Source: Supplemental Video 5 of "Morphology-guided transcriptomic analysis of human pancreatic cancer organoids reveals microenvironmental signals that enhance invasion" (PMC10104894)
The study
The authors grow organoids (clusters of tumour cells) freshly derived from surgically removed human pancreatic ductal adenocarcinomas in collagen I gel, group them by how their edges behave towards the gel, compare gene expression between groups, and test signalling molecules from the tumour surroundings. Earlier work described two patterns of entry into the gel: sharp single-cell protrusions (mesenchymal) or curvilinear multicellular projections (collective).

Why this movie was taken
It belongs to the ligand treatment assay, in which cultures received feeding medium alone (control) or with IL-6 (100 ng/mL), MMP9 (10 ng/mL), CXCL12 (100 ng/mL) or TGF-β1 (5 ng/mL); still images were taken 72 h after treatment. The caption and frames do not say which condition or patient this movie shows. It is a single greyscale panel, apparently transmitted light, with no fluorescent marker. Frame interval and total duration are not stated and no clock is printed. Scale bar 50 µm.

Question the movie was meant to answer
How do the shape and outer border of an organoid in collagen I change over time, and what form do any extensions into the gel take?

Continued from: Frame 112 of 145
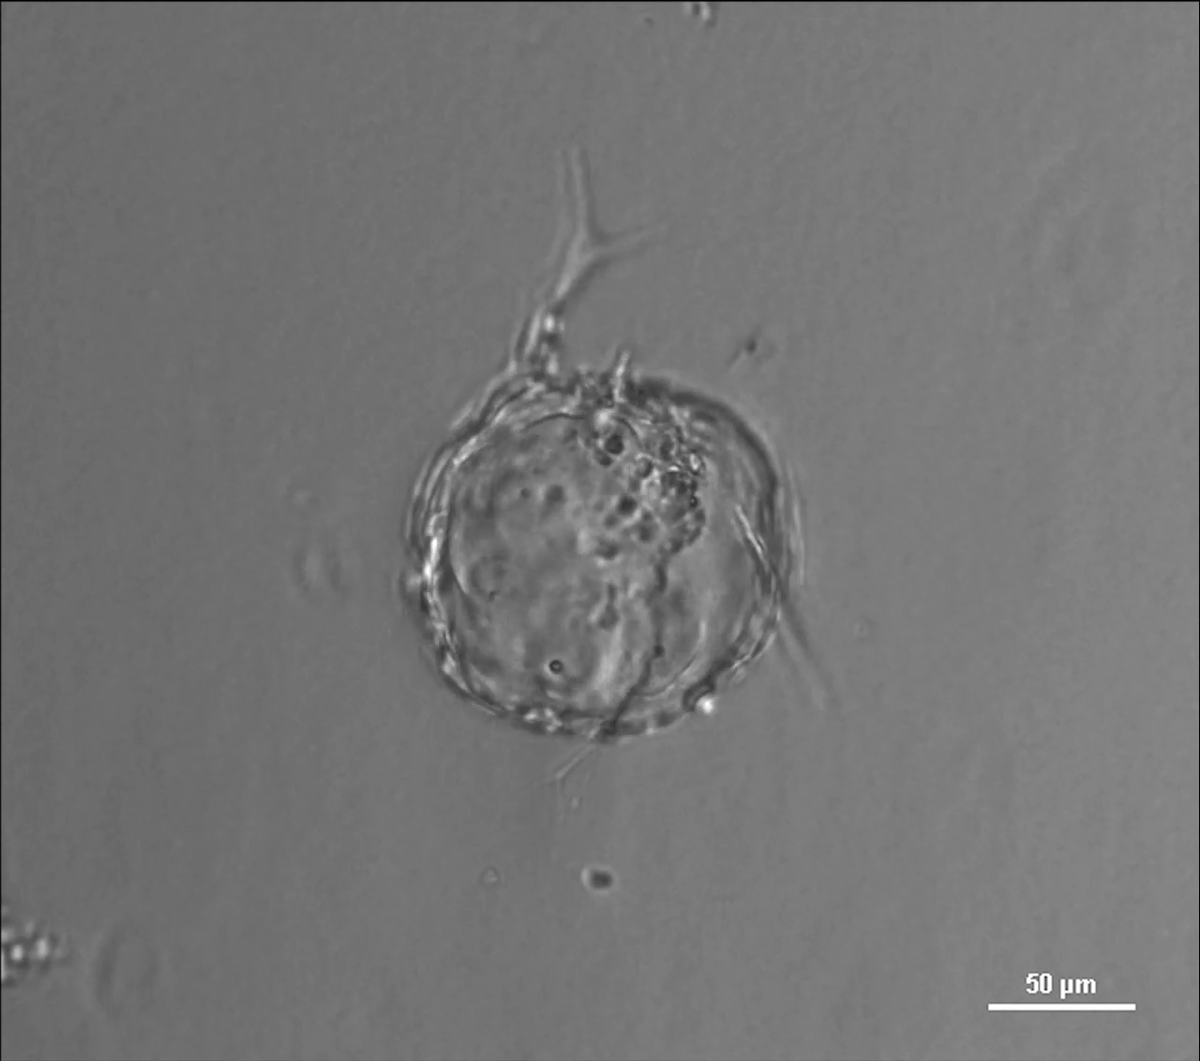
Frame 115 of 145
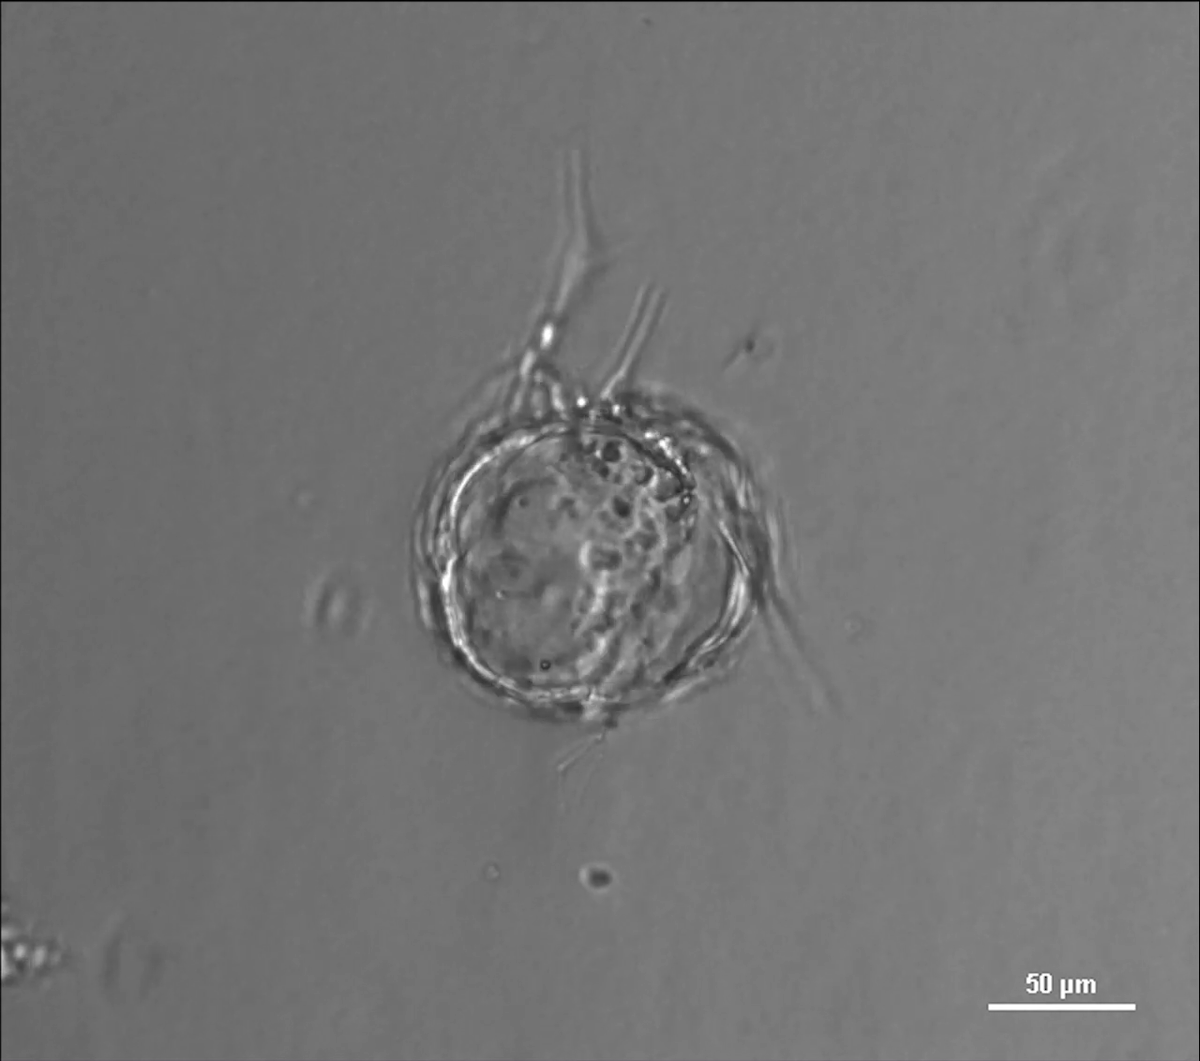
The cyst deflates further, in a second sudden step that fits a wall still leaking rather than one that resealed at once, although contraction could contribute. The outer border first holds, then drops to about 118 by 109 µm, roughly a quarter less volume if depth scales alike. The lumen-facing epithelium draws inward as a thick, notched ring, leaving layered cap material outside it on the stalk side. The wavy dark line breaks up and a broader cobblestone band takes its place, more like a shifting fold or cell boundary than a fixed process.

The stalk's neighbour reappears, lengthening slightly and then abruptly to about 40 µm. Its tips lie well beyond the stub, so border retreat alone cannot explain it. Rapid actin-driven regrowth along an existing track is possible, but so is return into focus; the earlier withdrawal and loss of adhesion are therefore less certain.

The stalk's tips stay anchored as its base is pulled into two strands, while its side arm fades. No cohesive strand forms.

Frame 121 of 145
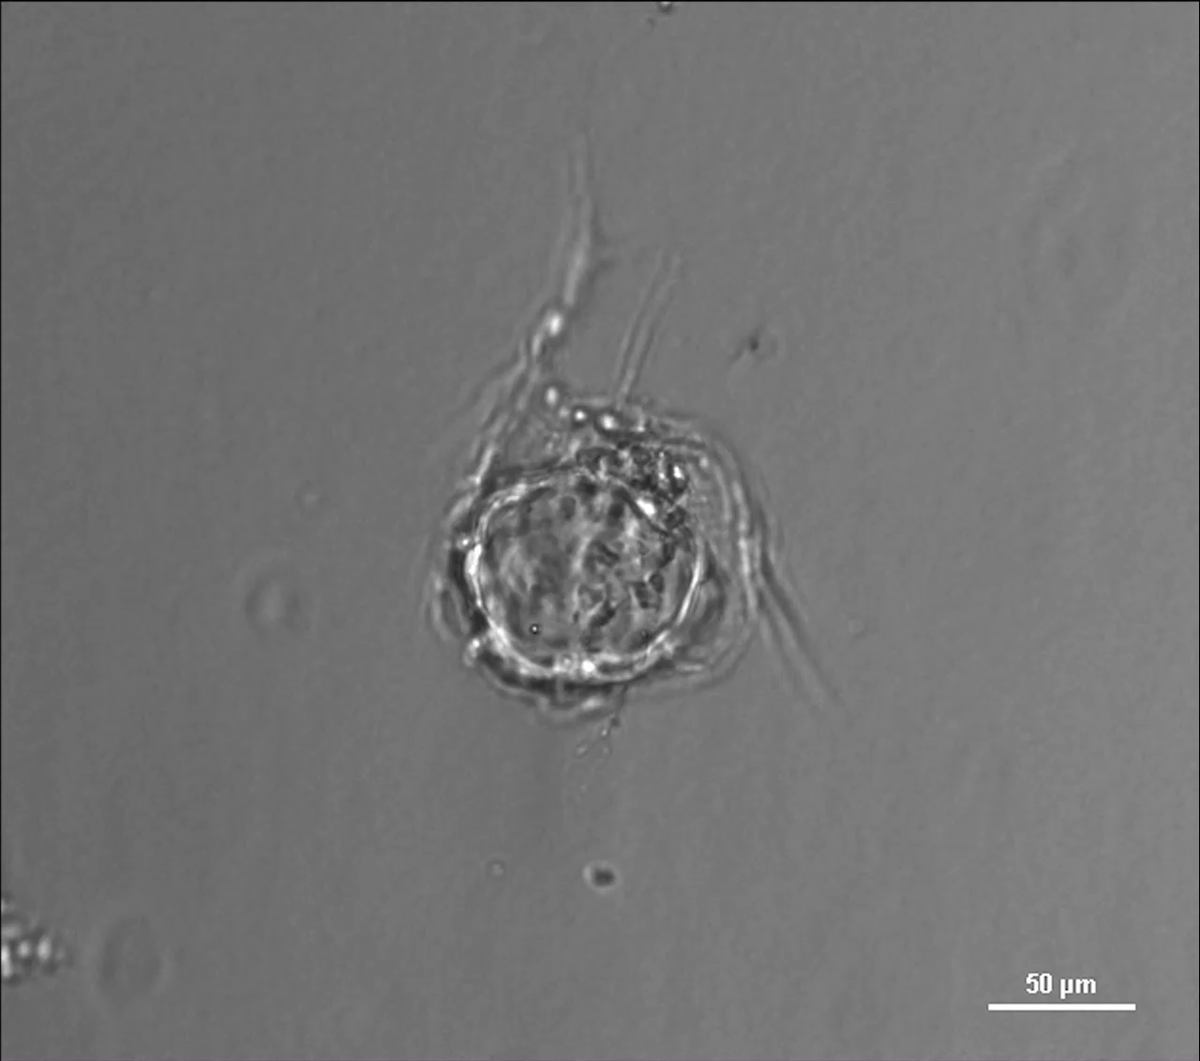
The cyst collapses again, and its lumen-facing epithelium pulls away from an outer layer that stays behind. The inner ring first holds, rounds slightly and shrinks a little, then drops abruptly near the end, going overall from about 102 by 96 to 81 by 73 µm, roughly half its volume if depth scales alike. Leakage still fits best, perhaps with contraction. The ring thickens and the cobblestone pattern becomes denser, as expected if stretched cells crowd together.

A thin curved film remains near the old border, mainly on the side-process flank, with granular cap material between it and the ring. A similar film appeared in the first collapse, so it is probably anchored outer cells or compacted matrix rather than chance debris.

The side lines and the stalk's neighbour still meet this outer layer, and the stalk's stretched strands run into it. They may therefore arise from cells outside the lumen-facing wall, which weakens the earlier attribution to that epithelium. The neighbour's faint tips advance about 10 µm, while the stalk's stay anchored. No cohesive strand forms.

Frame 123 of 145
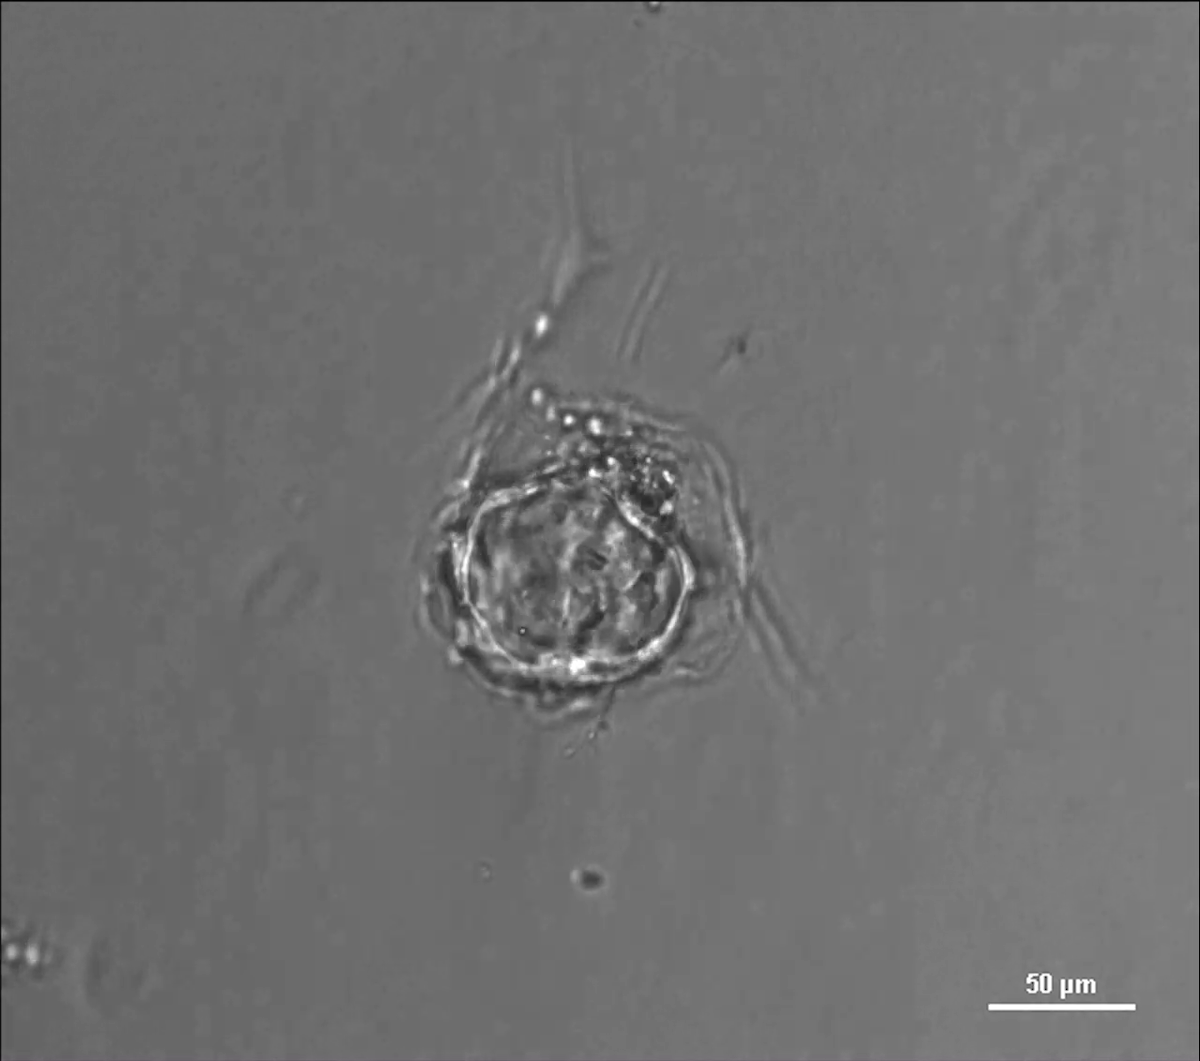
The lumen-facing epithelium slackens a little further, mainly on its cap side, while the outer layer stays in place. In one step its cap-side wall flattens and dents beside the granular cap. Its depth falls from about 73 to 68 µm while its width stays near 81 µm. This suggests a small further loss of lumen pressure or local wall contraction, with no sign of refilling yet. The cobblestone pattern inside softens, but out-of-focus debris changes too and the whole field shifts sideways by about 4 µm, so that is probably a focus shift.

The stalk keeps its place in the collagen, and a short side spur near its fork spreads by only a few micrometres, making a clearer Y; focus could account for part of this. Its neighbour loses the lower stretch of its visible length, leaving a gap of roughly 12 µm to the outer layer. Detachment or a base out of focus would both explain this, so its origin there is less certain than I suggested. The side lines still meet the film. No cohesive strand forms.

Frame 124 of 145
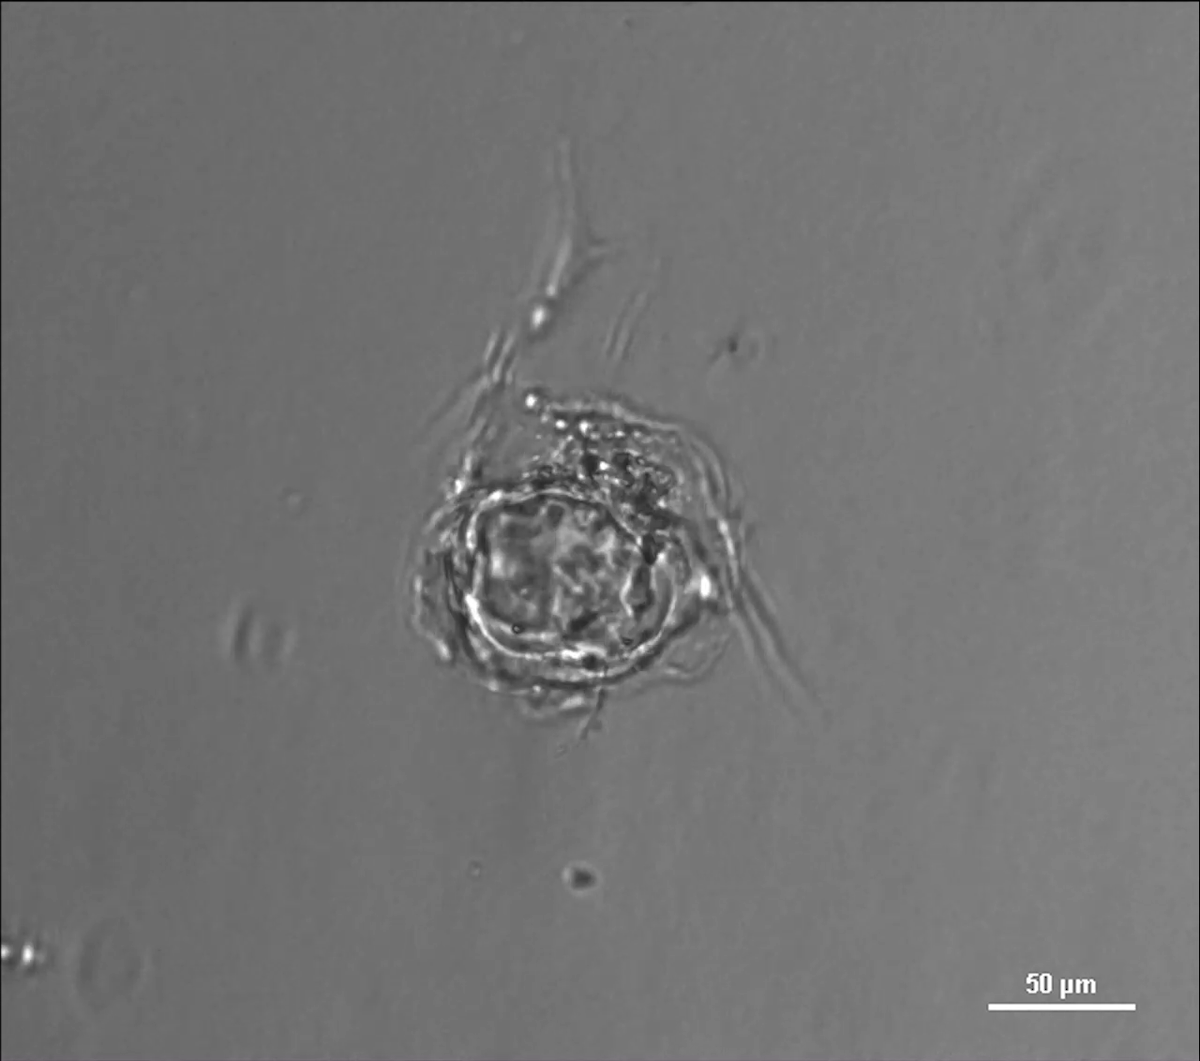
The lumen-facing epithelium collapses further in a single step, and this time it buckles as well as shrinks. Its inner ring drops from about 81 by 68 to 72 by 58 µm, roughly a third of its volume if depth scales alike. A second contour now runs outside the ring and a fold juts into the lumen on the side-process flank, as expected if a stretched wall loses pressure faster than its cells can shorten. Leakage still fits best, though contraction could add to it, and part of the double contour may come from a focus shift.

The granular cap spreads into the space the wall gives up, while the outer film largely stays put. A bright body appears between ring and film, perhaps a rounded cell or a point where the wall is tethered. The side lines look sharper and run smoothly into the film, supporting an origin in the outer layer.

The stalk's fork remains anchored, so its hold on the collagen again outlasts lumen pressure. Its neighbour is fainter and still disconnected. No cohesive strand forms.

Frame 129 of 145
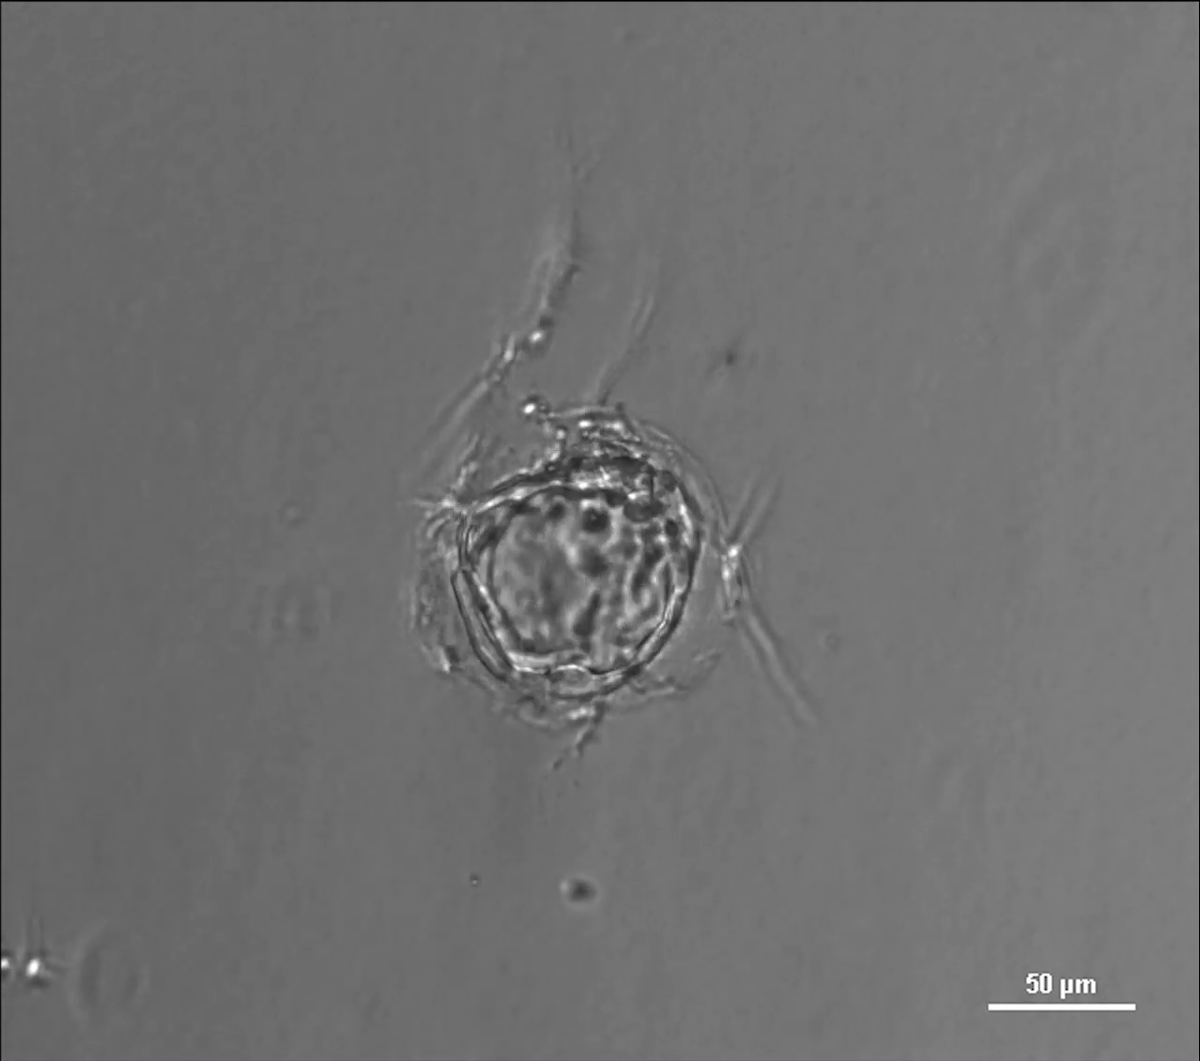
The epithelium reseals again: the ring first stays collapsed and becomes boxy, then rounds up abruptly in the last step. Its outer contour grows from about 71 by 62 to 81 by 73 µm, roughly half more volume if depth scales alike. The inward fold largely disappears, although one flank stays double-contoured. Lumen pressure from renewed secretion probably pushes the wall out, helped perhaps by relaxing contraction. The cap is compressed into a thin band once more.

The outer layer remodels too. Where the side lines met the film, a bright, elongated node forms just outside the ring and sprouts two diverging arms, up to about 30 µm long, while the original tips hold their place. This could be a spindle-shaped cell outside the epithelium or a branching process; focus may sharpen it. A short spike also appears on the opposite flank and persists.

The stalk stays anchored, but its spur fades. Its neighbour again reaches the outer layer, making true detachment less likely than a base out of focus. No cohesive strand forms.

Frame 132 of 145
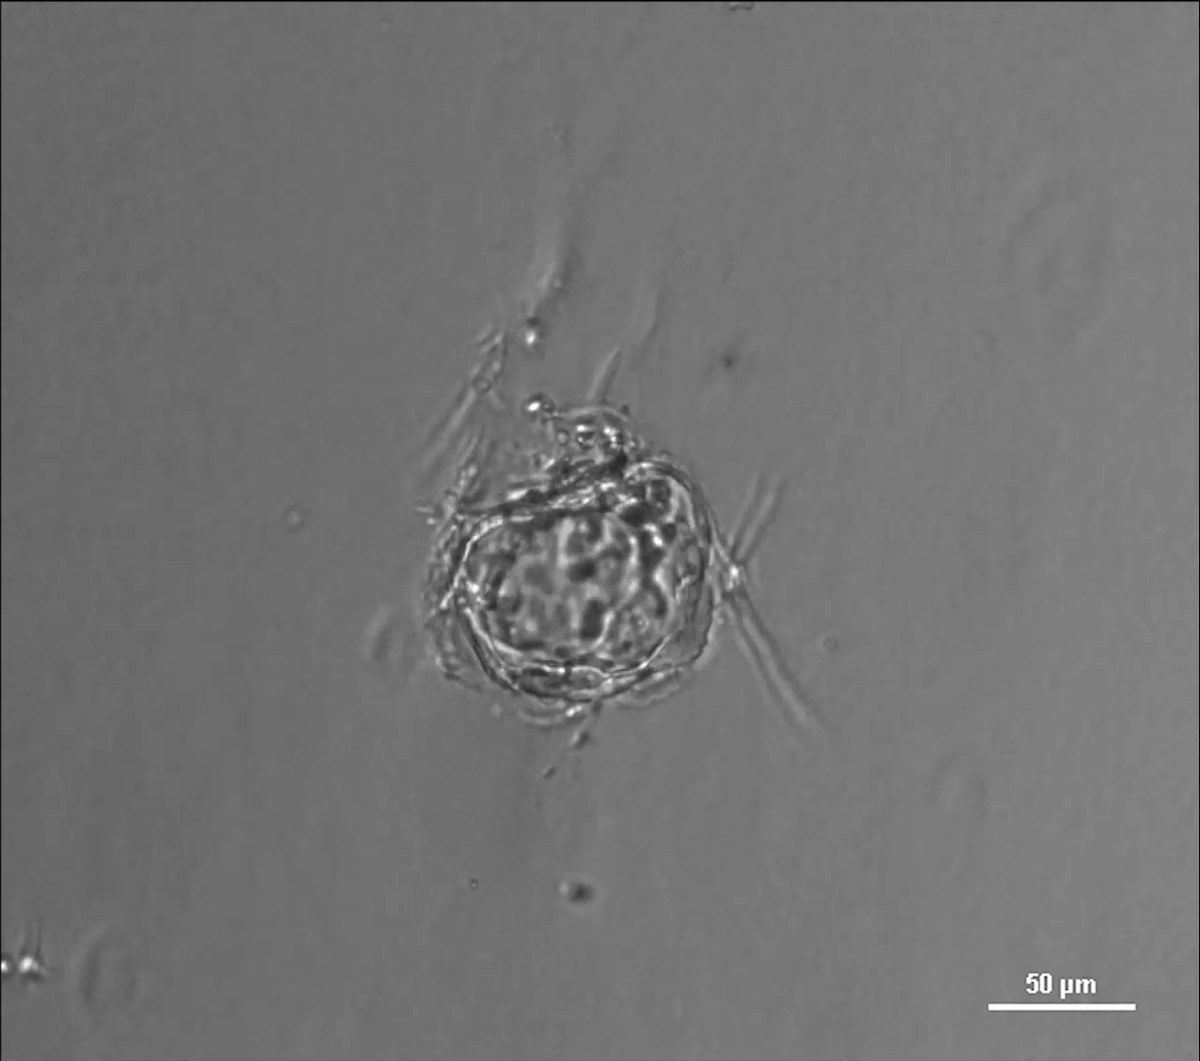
The epithelium buckles again before it resumes expanding, so its recovery is uneven. In the first step a dark crease cuts across the lumen on the flank away from the side process, and that wall becomes angular. It is gone in the next new image, as the ring rounds and widens from about 82 to 89 µm, mostly toward the side process, so the buckling is brief. Its depth changes little because the cap-side wall stays flattened, leaving a granular knob outside it. A small pressure loss followed by renewed secretion would fit, but so could uneven wall contraction and relaxation.

The side node shortens to a compact point against the advancing wall while its two arms persist, so a branch point is now likelier than the spindle-shaped cell I suggested. The original tips shift outward by only about 4 µm.

The stalk's lower strands turn beaded and fray at their upper ends, and its outer fork fades. Their gap to the bright bead stays near 10 µm, so there is no clear sign of detachment, and focus may account for the fading. No cohesive strand forms.

